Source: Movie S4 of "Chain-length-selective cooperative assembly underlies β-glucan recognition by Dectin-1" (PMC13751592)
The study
The authors examine how the lectin domain of mouse Dectin-1, an innate immune receptor, interacts with soluble β-glucans. They use mass spectrometry, flow-induced dispersion analysis, chemical crosslinking and high-speed atomic force microscopy (HS-AFM).

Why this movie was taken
Other movies use laminarin, a short β-glucan. This one uses scleroglucan, a much longer β-(1→3)-glucan with β-(1→6)-linked glucosyl side chains. Scleroglucan was adsorbed on freshly cleaved mica in PBS (pH 7.4) at room temperature, and purified recombinant Dectin-1 was added (0.7 µM final according to the methods). There are no cells and no fluorescent labels: this is a single-panel tapping-mode topography image in a brown-to-yellow scale, where brighter presumably means higher. The long thread-like features are scleroglucan chains. The printed clock runs from 0.0 s to about 391 s; some intervals were cut and are marked by fade-out/fade-in transitions. Scale bar 100 nm.

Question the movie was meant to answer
Does Dectin-1 interact with long scleroglucan chains, and if so, where along them and how does this change with time?

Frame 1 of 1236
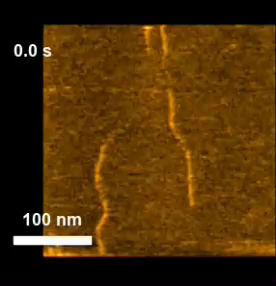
Scleroglucan lies on the mica as separate, extended chains with no obvious Dectin-1 attached, giving a starting state against which binding can be judged. One chain runs for more than 200 nm and another for about 150 nm before leaving the field, with a short third piece at the edge. In neutral water, scleroglucan is known to form stiff triple helices (PMC6155179), and the gentle bends with no coiling here fit that, although single strands cannot be counted at this resolution. The long chain fades out over roughly 45 nm and then resumes in line; that stretch is probably loosely adsorbed and moving under the tip, but a real break is possible.

Dectin-1 normally sits on macrophages, dendritic cells and neutrophils, where its C-type lectin-like domain recognises fungal β-(1→3)-glucan without needing calcium (PMC7915573). Particulate glucan clusters the receptors and triggers Syk signalling and phagocytosis, whereas soluble glucans often bind but activate weakly. Here only the isolated lectin domain is studied, without membrane or signalling.

A long chain offers many repeated potential sites, so bound protein should appear as raised, compact particles on it. The chains are fairly even in height and carry no such particles, so either protein has not yet arrived or its visits are too brief to catch.

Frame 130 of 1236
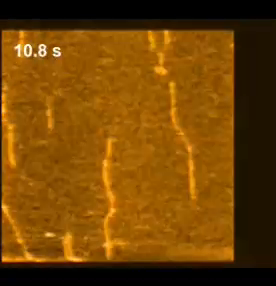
Scleroglucan is mobile on the mica, held in some stretches and free in others, and persistent Dectin-1 binding is still not evident. The faint stretch of the long chain fills in by 1.6 s and gaps again at 10.8 s, which favours intermittent adsorption over the break I had allowed. When filled, it mostly leads into the neighbouring short piece, so my earlier choice of which upper strand continues this chain may be wrong.

The imaged area has shifted, so the additional chains need not be newly adsorbed. One curved chain lies on the mica from about 5 s and is still complete at 10.4 s, then by 10.8 s has lost more than 100 nm while its upper part stays in place. So large a loss within about 0.4 s fits lift-off or tip-driven displacement; scission is possible, but enzymatic cutting is unlikely because Dectin-1 is a lectin.

A compact raised spot now sits at the gap in the long chain. It could be arriving Dectin-1 or a folded chain segment; only persistence or return would support binding.

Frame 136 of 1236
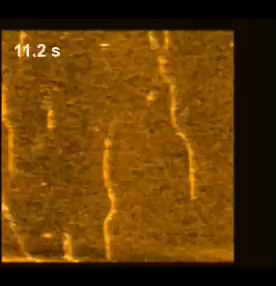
Scleroglucan keeps alternating between held and loose stretches, and this interval weakens the case that the raised spot was stably bound Dectin-1. The spot is still at the gap in the long chain at 11.0 s, now meeting the lower segment, but by 11.2 s a thin, bent strand fills most of the gap and the compact spot is gone. A looped or folded segment settling back onto the mica probably explains this best, although a Dectin-1 molecule that stayed for only a few tenths of a second would look much the same. The upper end of the central chain also gains a faint curved extension, probably a loose tail briefly pressed down.

Compact spots also occur off the chains. One beside the short lower chain stays put throughout, and another appears beside the long chain at 11.2 s. These could be protein or other material adsorbed to mica, so a bright spot alone does not show glucan recognition. Repeated, lasting contact with a chain is still needed.

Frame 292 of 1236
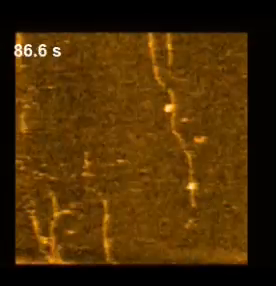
Scleroglucan now carries compact particles that behave as bound Dectin-1 should, the strongest evidence for binding so far. Up to 16 s the long chain was bare, but after the cut a tall particle sits at its upper bend in every view from 80.4 to 86.6 s. That persistence favours attachment over a chance encounter or a briefly folded strand. A second particle visits a site roughly 25 nm from the free end from 84.6 to 85.4 s, is gone at 85.6 s and is back at the same place at 86.6 s, while others appear on bare mica nearby and do not stay put. Protein is therefore probably exchanging between surface, solution and chain, with stays of differing length. Whether each particle is one lectin domain or a small oligomer cannot be told from its tip-broadened size.

The central chain has lost its upper half, and chains at the left are kinked, with tall material at their fork that could be clustered protein or tangled glucan. Loosening from mica or tip disturbance could explain the gaps, as could protein competing for surface contacts. The chains' dimmer look may only reflect height rescaling against taller particles.

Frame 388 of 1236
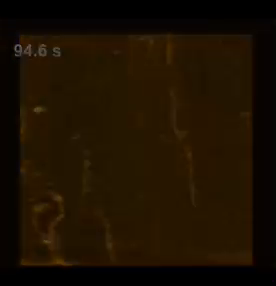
Dectin-1 binding to scleroglucan now looks reversible. The particle at the upper bend of the long chain is still there at 89.8 s but gone by 90.2 s, so, if it stayed bound between scans, it remained for more than 9 s. In that same view a similar particle appears on bare mica just beside the chain and stays until about 91.6 s, probably the same protein just released, although the tip could have pushed it off. The particle near the free end has already left by 86.8 s, and another touches the upper part only briefly at 91.8 s. Stays therefore range from a fraction of a second to several seconds, as weak single-site contacts might, and the vacated chain stays intact.

The central chain's upper part reappears and by 93.4 s connects to its lower part, so I was wrong to call it lost; it had probably just loosened. The long chain also changes which upper strand it meets, so those junctions are probably contacts or mobile segments. The final dimming is the edit fade, not unbinding.

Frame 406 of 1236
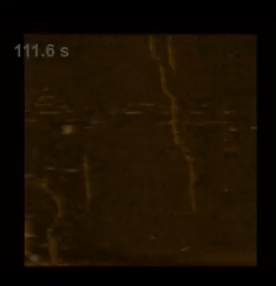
Scleroglucan has settled into a more continuous state with no clearly lasting Dectin-1 on it, so the protein's earlier visits did not build up into a stable coat. After the 17 s cut, the long chain runs unbroken from its free end into the left upper strand, while the right upper strand stops beside it. This supports the idea that their junctions are changeable contacts, and shows that the chain was still intact after the particle left its upper bend. At most small bumps remain on it, though the edit fade could hide low, bound protein.

Short streaks along single scan lines now cross a band of mica and touch the long chain. They are probably weakly held protein moving faster than the scan, although loose glucan or tip disturbance would look similar. One compact particle sits off the chains, so mica still offers competing adsorption sites. The looped chain at the left has opened into a smooth curve, and the central chain's lower part is not visible, probably from rearranged surface contacts; the steps fall within the cut.

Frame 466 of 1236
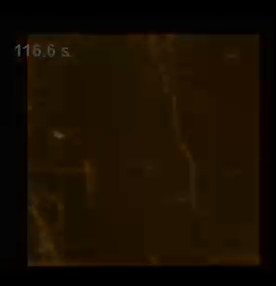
Dectin-1 is probably revisiting scleroglucan briefly and at preferred places, rather than spreading along it. A raised bump sits just below the lower bend of the long chain at 112.4 s and is absent at 113.4 s; another, roughly 15 nm farther from the free end, then stays in consecutive views from 113.6 to 114.8 s and is gone at 115.2 s. The free-end region carries a bump at 114.4 s and again, at the very tip, at 114.8 s, while the straight stretches between stay mostly bare. Return to one bend suggests a favourable stretch rather than a single exact site, but a kink that lifts and settles under the tip could also explain it.

Near the field's lower edge, tall material gathers again from 112.4 s where two strands converge, and it remains through 115.8 s. Several proteins held by neighbouring chains would give this, as would tangled glucan, so height alone cannot decide. My view that the system had settled was therefore premature. The particle off the chains shifts between scans, suggesting weakly held protein moving over mica or being replaced. The final loss of detail is the edit fade.

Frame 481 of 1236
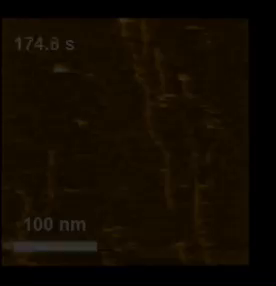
Scleroglucan is still intact after the 58 s cut, but there are more mobile contacts around it, so Dectin-1 is probably exchanging rapidly rather than coating the chain. At about 174.8 s the long chain keeps its two bends and free end, with no clear tall particle at the lower bend or the tip. The edit fade-in could hide low ones, so loss of the earlier bump is only tentative.

Short single-scan-line streaks now cluster between the end of the right upper strand and a compact particle beside it, and more lie further out. Weakly held protein visiting a loose glucan segment could give this, as could that segment flapping under the tip.

A strand of roughly 100 nm now runs beside the long chain's lower half, toward a fork at the lower edge. It may have been mobile or desorbed before and since settled onto mica; its arrival falls within the cut. Particles on bare mica show that surface adsorption still competes with chain binding.

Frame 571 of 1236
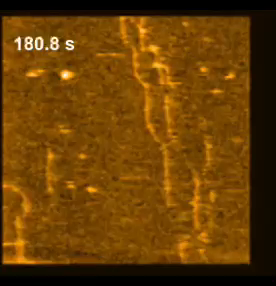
Scleroglucan is being held along more of its length while compact particles, probably Dectin-1, visit mainly its looser segments. The right upper strand ended near the streaks at 174.8 s; detached pieces then appear below it, and by 180.8 s it reaches almost to the long chain's lower bend. Its apparent end was therefore probably a mobile stretch, so the streaks there owed at least something to flapping glucan.

Two tall particles sit on this strand at 179.6 s, but by 180.8 s the tall spots lie higher, at its kinks. Rapid exchange or sliding could explain this, as could a folded strand relaxing. A strand farther right carries a row of particles at 177.0 s that is gone by 178.4 s, suggesting that several sites can be occupied briefly.

The long chain stays intact and mostly bare, with no lasting bump at its lower bend, which weakens my idea of a favoured site there. Looser glucan may expose more binding surface, but it also makes false bumps likelier.

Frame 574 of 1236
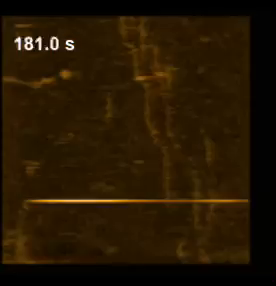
Scleroglucan keeps exchanging between loose and adsorbed states, and one new segment changes how I read the "off-chain" particles. By 181.0 s a strand enters from the left edge, passes where an elongated particle lay at 180.8 s and reaches almost to the tall compact particle, which has stayed in place. Those particles may therefore sit on a mobile glucan strand that was too loose to image, so my earlier assignment of off-chain particles to bare mica was too firm. The strand could instead have settled beside mica-bound protein by chance.

Another short segment appears left of the long chain, while the short left-hand strand is no longer clear. The long chain is still traceable, and a raised streak spans the gap to its neighbour at the upper bend. Bridging protein is possible, but a flapping strand is likelier.

One intense scan line, probably a tip disturbance or very tall loose material, likely compresses the height scale, so dimmer particles do not demonstrate unbinding.

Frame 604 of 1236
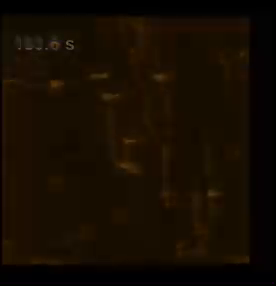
Dectin-1 is now probably staying at free ends and kinks of scleroglucan, while the long chain beside them remains intact and largely bare. The short strand to its left lengthens after 181.0 s, and from 181.6 to 183.6 s a tall particle caps its upper end, alternating between compact and streaked. Another holds near the upper kink of the right-hand strand over most of the same period, so these are not just single-scan encounters.

The left-edge particle shifts toward the long chain at 181.6 to 181.8 s, then settles farther back at the strand's tip by 182.4 s and stays there. This supports its attachment to glucan and means I was wrong to treat it as fixed. These apparent ends may not be true chain ends: NMR on shorter glucans found that Dectin-1 recognises the middle of the chain and not its ends (PMC7915573). Protein holding down a strand whose loose continuation is not imaged fits that better, but a frayed or looped end lifting under the tip would look similar.

The short strand's lower end keeps changing contact with a neighbouring segment, and appears hooked by 183.6 s, probably through loose adsorption. The final dimming is the edit fade.

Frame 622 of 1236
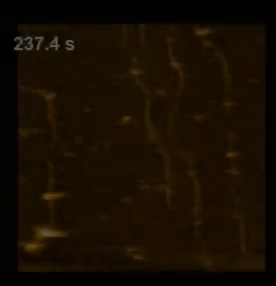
Scleroglucan now holds compact particles on several chains at once, the widest distribution so far and consistent with Dectin-1 occupying multiple sites along a long glucan. After the 54 s cut, the strand farthest to the right carries several separate bumps, recalling the brief row at 177.0 s, and one marks the long chain's upper bend. Bare stretches remain between them, so this is still sparse binding, and one time point cannot show how long each lasts.

The left-edge strand now turns at a raised kink and continues downward with a gap. If it is the same chain, I was wrong to call that site its tip; the rest was probably too loose to image. Taller, broader particles sit on its lower part and where it disappears. They could be clustered protein, perhaps held by several neighbouring sites, or folded glucan smeared by the tip.

The short strand beside the long chain is no longer visible, though a particle remains near its former place. The long chain still reaches its free end, so it shows no sign of breakdown.

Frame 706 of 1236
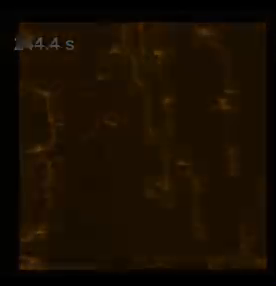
Dectin-1 is probably binding scleroglucan at two speeds, with a few sites held for seconds and most visited briefly, and more sites fill toward the end. A tall particle low on the left-edge strand keeps its place in every view from 237.4 to 244.2 s, about 7 s. The cluster below it shrinks by 240.8 s and breaks into streaks, then partly regathers by 244.2 s. A loosely held assembly exchanging protein would do this, although unravelling glucan or tip disturbance could too. The edit fade leaves the long-lived particle's final fate unclear.

Above it, the strand's loose end points left at 238.8 s and right at 239.8 s, so bright bars there may partly be flapping glucan; from 241.4 s a tall spot recurs there in almost every view.

The right upper strand meets the long chain at 239.8 s, then carries several bumps at 241.0 s. By 242.2 s its lower part leads past that chain to a particle capping the lower strand, so the two I treated as separate are probably one mobile chain. The long chain stays intact but gains two visitors: one on its upper part from 241.4 to about 243.8 s, and one roughly 20 nm from its free end at 243.0 to 243.4 s and again by 244.0 s.

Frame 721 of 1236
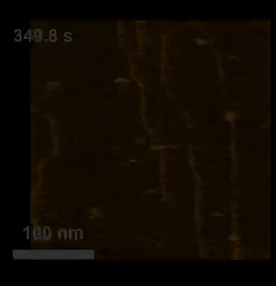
Scleroglucan is now held against the mica along more of its length, while Dectin-1 still shows only sparse occupancy about 112 s after the 237.4 s view. The 105 s cut hides the steps between, and the edit fade-in could conceal low bound protein, but no coat has accumulated. The left-edge strand has rearranged: it now runs on through its kink, which lies lower than before, and its part below the kink no longer carries the tall particle held there for about 7 s, so even that longer-lived site was probably reversible. The particle capping the lower right strand is also gone, and this strand now leads up toward the right upper one, past the long chain, supporting my view that they are one mobile chain.

The far-right chain can be followed for roughly 170 nm below a compact particle where its trace thins out, with another particle farther down. Both could be Dectin-1 at separate sites, although a loose loop could mimic the upper one. The long chain remains traceable to its free end; a streak crosses its lower bend, probably mobile protein or a flapping segment. Particles away from visible chains persist as a competing population.

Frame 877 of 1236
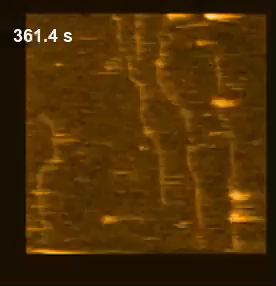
Dectin-1 is probably accumulating for several seconds at a few sites on the far-right scleroglucan chain, while still leaving most glucan bare. A tall particle low on this chain appears by 356.6 s; a second is just above it from about 358.8 s, and both are still there at 361.4 s, roughly 25 nm apart. Farther up, where the trace breaks, raised material at 350.6 s is gone by 359.0 s and returns at 361.4 s. Rebinding would explain this, though a loose loop there could lift repeatedly.

Bumps also recur at the long chain's lower bend, at 350.6, 355.8 and, more weakly, 361.4 s, so I dismissed a favoured site there too readily. Tall material at the left-edge strand's lower end lasts from about 351 s; the field then moves up and its border cuts through this site, so its fading does not show release. The same shift brings into view, at the upper edge, material several times taller than the chains where the right and far-right strands bend toward each other. Clustered protein or tangled glucan would both fit.

The right strand runs continuously at 350.6 s, gaps, then rejoins by 359.0 s, strengthening the single-chain reading. More streaks by 361.4 s suggest loosely held protein or glucan, although unstable tip contact could add to them.

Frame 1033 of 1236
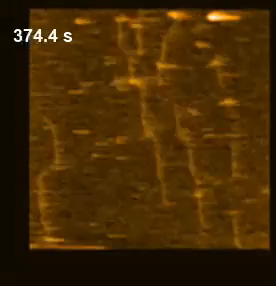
Dectin-1 is probably turning over site by site on scleroglucan, yet occupancy of the long chain is rising: bumps more than twice its height average about 1.3 per view here, against 0.4 in the preceding interval. On the far-right chain, the lower of the paired particles leaves by about 363.6 s, while the upper one remains at 367.8 s and is gone by 370.0 s, a stay of roughly 10 s. The unequal departures argue against one stable complex bridging both sites.

A particle occupies the middle right strand from about 362.8 to 372.0 s and shifts sideways by roughly 20 nm with it, favouring attachment to glucan over mica. By 374.4 s it is gone and the strand is gapped and displaced, so a loose loop settling remains possible. Another recurs on the right upper strand in most views from about 365.6 s.

The long chain's lower bend is raised in every view from 366.4 to 373.6 s, about 7 s, then clears at 373.8 s, making a favoured site more plausible. From about 372.4 s a raised patch comes and goes near its upper bend. The chain stays continuous, as expected for binding without cleavage. The tall material at the field's upper edge remains throughout.

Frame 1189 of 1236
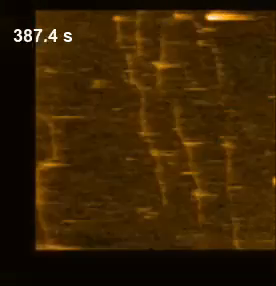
Dectin-1 is probably occupying several scleroglucan sites at once, with stays of up to about 8 s on the long chain, yet the chains still gain no coat. Raised material settles at the long chain's upper bend, about 10 nm below the earlier patch, from roughly 375.8 until 383.6 s. From about 382.2 s a taller particle sits just above it; this one is alone at 385.2 s and is unclear by 387.4 s. Sliding from the bend is unlikely, because both are present together at 383.2 s, so a second arrival fits better.

A particle on the right upper strand recurs at nearly the same place from 374.4 to 387.4 s, and so does one low on the right strand, though its height fluctuates. Stable attachment or rapid rebinding at the same site could give this, as could a lasting kink. Much larger patches cross the right-hand strands at 382.2 to 382.6 s and at 387.2 s, each gone within a view or two, probably passing clusters of protein or loose glucan.

The far-right chain joins by 376.6 s, then gaps again. A particle caps its lower segment at 385.2 and 387.4 s, while the one at the gap moves off the visible trace. That fits release, but also a flapping loop. The long chain stays continuous.

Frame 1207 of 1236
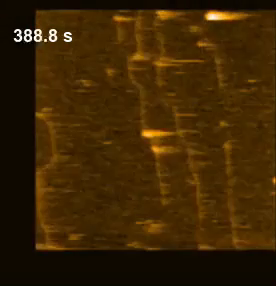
Dectin-1 is probably holding two neighbouring sites at the long scleroglucan chain's lower bend, roughly 23 nm apart, while sites on other strands empty or flicker. Two bumps, weak at 387.4 s, are both tall by 387.6 s, blur into one patch at 388.2 s and are separate again from 388.4 to 388.8 s. The single bump held here from 366.4 s lay between the two, so the bend is better described as a favoured stretch than as one fixed site, although a kink lifting under the tip remains possible.

The particle low on the right strand fades after 387.8 s and is gone by 388.4 s. Its chain remains straight and traceable there, which fits release better than the lasting kink I had allowed.

The cap on the far-right lower segment disappears by 388.2 s and returns at 388.4 s. Some apparent stays of several seconds may therefore have been repeated rebinding, or a flapping end.

The right strand joins at 388.6 s and gaps by 388.8 s. Raised material now sits side by side on two neighbouring upper strands, but a protein bridge is unproven.

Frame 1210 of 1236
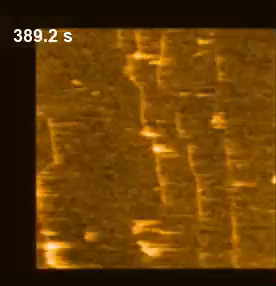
Dectin-1 is probably still holding the paired sites at the long scleroglucan chain's lower bend, where both bumps remain tall and separate at 389.2 s. The material at the upper bend and the neighbouring strand's bump also stay, so these sites outlast the faster exchange around them.

On the far-right chain, the lower segment's cap is no longer distinct, while a broad particle now fills part of the gap above it, where only a faint spot lay at 388.8 s. Protein moving or rebinding there would explain this, as would a loose loop lifting. The off-chain particle near the lower left has shifted by roughly 10 nm, about half the spacing of the paired bumps, fitting weak attachment or replacement.

The imaged area has moved and the height display brightened, so most of the tall material along the lower edge has come into view and need not have just assembled. It could be clustered protein or tangled glucan. By the same shift, the tall material that had held the upper edge for about 30 s has left the view, which is not unbinding.

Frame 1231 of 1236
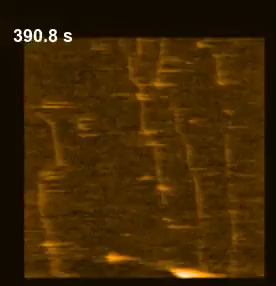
Dectin-1 is probably leaving, then revisiting, the lower bend of the long scleroglucan chain, so I was wrong that this pair outlasts its surroundings. Both bumps are tall until 389.4 s, weaken by 389.6 s and are nearly absent at 390.4 s, then a single tall patch returns near the upper of the two places at 390.6 s. At 390.8 s two weak streaks lie there, only about 14 nm apart, and the lower place is empty. A flapping kink remains possible, and the display dims from 390.2 s, but the weakening began earlier. A clear bump roughly 20 nm from the free end appears by 390.8 s, and one sits low on the right strand at 389.6 to 389.8 s.

The right strand becomes nearly continuous down to the lower edge, as if settling onto mica. The left-edge strand's lower cluster is compact at 390.6 s but mostly gone by 390.8 s, exposing the chain beneath it; release or unfolding glucan could explain this. Elongated material along the lower edge roughly aligns with that cluster from 389.8 s, perhaps as a crossing strand carrying protein.

To the end of this interval, the long chain remains traceable, with sparse, reversible contacts and no coat.

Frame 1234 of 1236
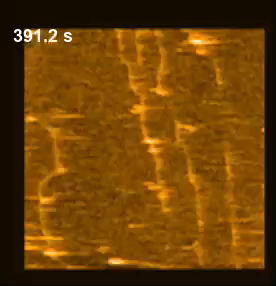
Dectin-1 is probably back at the long scleroglucan chain's lower bend, but not in the same arrangement: the two weak streaks of 390.8 s are compact, separate bumps by 391.2 s, roughly 14 nm apart. The upper one is at its former place, whereas the second lies several nanometres above the lower place held until 389.4 s, which stays empty. The height display has brightened, but the bumps also stand out more from the chain itself. This repeated return strengthens the idea of a favoured stretch with more than one binding position, though a kink that lifts under the tip would recur there too. The bump near the free end remains, so it was more than a single-scan encounter.

The left-edge strand now curves continuously through its former gap, supporting one chain with a loose middle. The right strand does the reverse, gapping again below a capped upper end, so its settling onto mica was temporary. A particle beside its lower segment now meets that segment's end, through capture or a moving strand, while the one in the far-right gap is no longer distinct.

The scan area has shifted, so the tall material at the upper edge need not be new, and that lost from the lower edge need not have dissociated.

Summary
Scleroglucan, a long and probably triple-helical β-glucan, lies on mica and offers the Dectin-1 lectin domain many repeated potential sites. Until 16 s the chains showed only loosening and re-adsorption, with no lasting particle. From 80.4 s, compact particles that are probably Dectin-1 appeared on chains. One stayed at the long chain's upper bend until 89.8 s and had left by 90.2 s. At 111.6 s chains were again mostly bare. Particles then visited kinks, loose segments and apparent ends (179.6-183.6 s), and occupied several chains at once from 237.4 s, one for about 7 s. From 350.6 to 391.2 s, stays ranged from under a second to about 10 s, with repeated returns to the long chain's lower bend. Occupancy rose unevenly: views with at least one bump more than twice the long chain's height were 3% at 0-16 s, 71% at 80-94 s, about 12% at 112-183 s, 64% at 237-244 s and 72% at 350-391 s. The other chains gapped, rejoined and moved, but the long chain stayed traceable and no coat formed. This fits weak, reversible, site-by-site binding with modest accumulation and no cleavage, although folded or flapping glucan can mimic some particles.

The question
The movie answers partly. Dectin-1 probably interacts with scleroglucan, reversibly and at sparse sites. On the long chain, bumps concentrate about 10-30 nm from the free end, around the lower bend (60-90 nm) and from the upper bend upward (beyond about 130 nm); the stretches between are nearly always bare. Kinks and loose parts of other chains, and separate points on the far-right chain, are also visited. The best evidence is the upper-bend particle (80.4-89.8 s), the near-end site used in several separate periods, the far-right pair leaving at different times (356.6-370.0 s) and the lower bend (366.4-373.6 s and 387.6-391.2 s). With time, the long chain's bumps rise from about 0.4 per view near 350-361 s to 1.6 near the end, while the far-right chain falls, so build-up is real but patchy. The companion movie of another chain at a late stage (S5) shows dense patches, so this record may end before occupancy is high. Cuts hide long intervals. The movie cannot identify unlabelled particles as Dectin-1, give their stoichiometry or prove general site preference. Dectin-1 alone on mica (companion movie S1) gives similar streaks and spots, so off-chain ones fit mobile protein, but there is no protein-free glucan over the same time.

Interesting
1. Two bumps recur at the lower bend, roughly 23 nm apart at 387.6-389.4 s but only about 14 nm apart at the end, and the far-right pair was about 25 nm apart. A helix defect might expose a stretch of binding surface, or neighbouring proteins might help each other bind; with laminarin, the lectin domain oligomerises cooperatively (PMC7915573). Confidence is low to moderate, since a flapping kink would recur too. Compare glucan alone at several tapping forces, and test whether paired occupancy exceeds chance.

2. Stays differ widely, from a single scan to about 10 s, and taller material at the field's upper edge lasted about 30 s (358.8-388.8 s) until the field moved. Monomers and small oligomers, or differing sites, could explain this. I am moderately sure of the spread, less of its cause. Measure dwell times against particle height and Dectin-1 concentration, with a binding-site mutant and laminarin competition.

3. Particles often coincide with loose glucan, yet the near-end site lies on a straight, well-held part of the long chain. Flexible segments may be better ligands, bound protein may loosen chains from mica, or the tip may disturb both. Confidence is low. Score segment mobility before and after each arrival, with and without protein, and repeat on a surface that holds glucan differently.

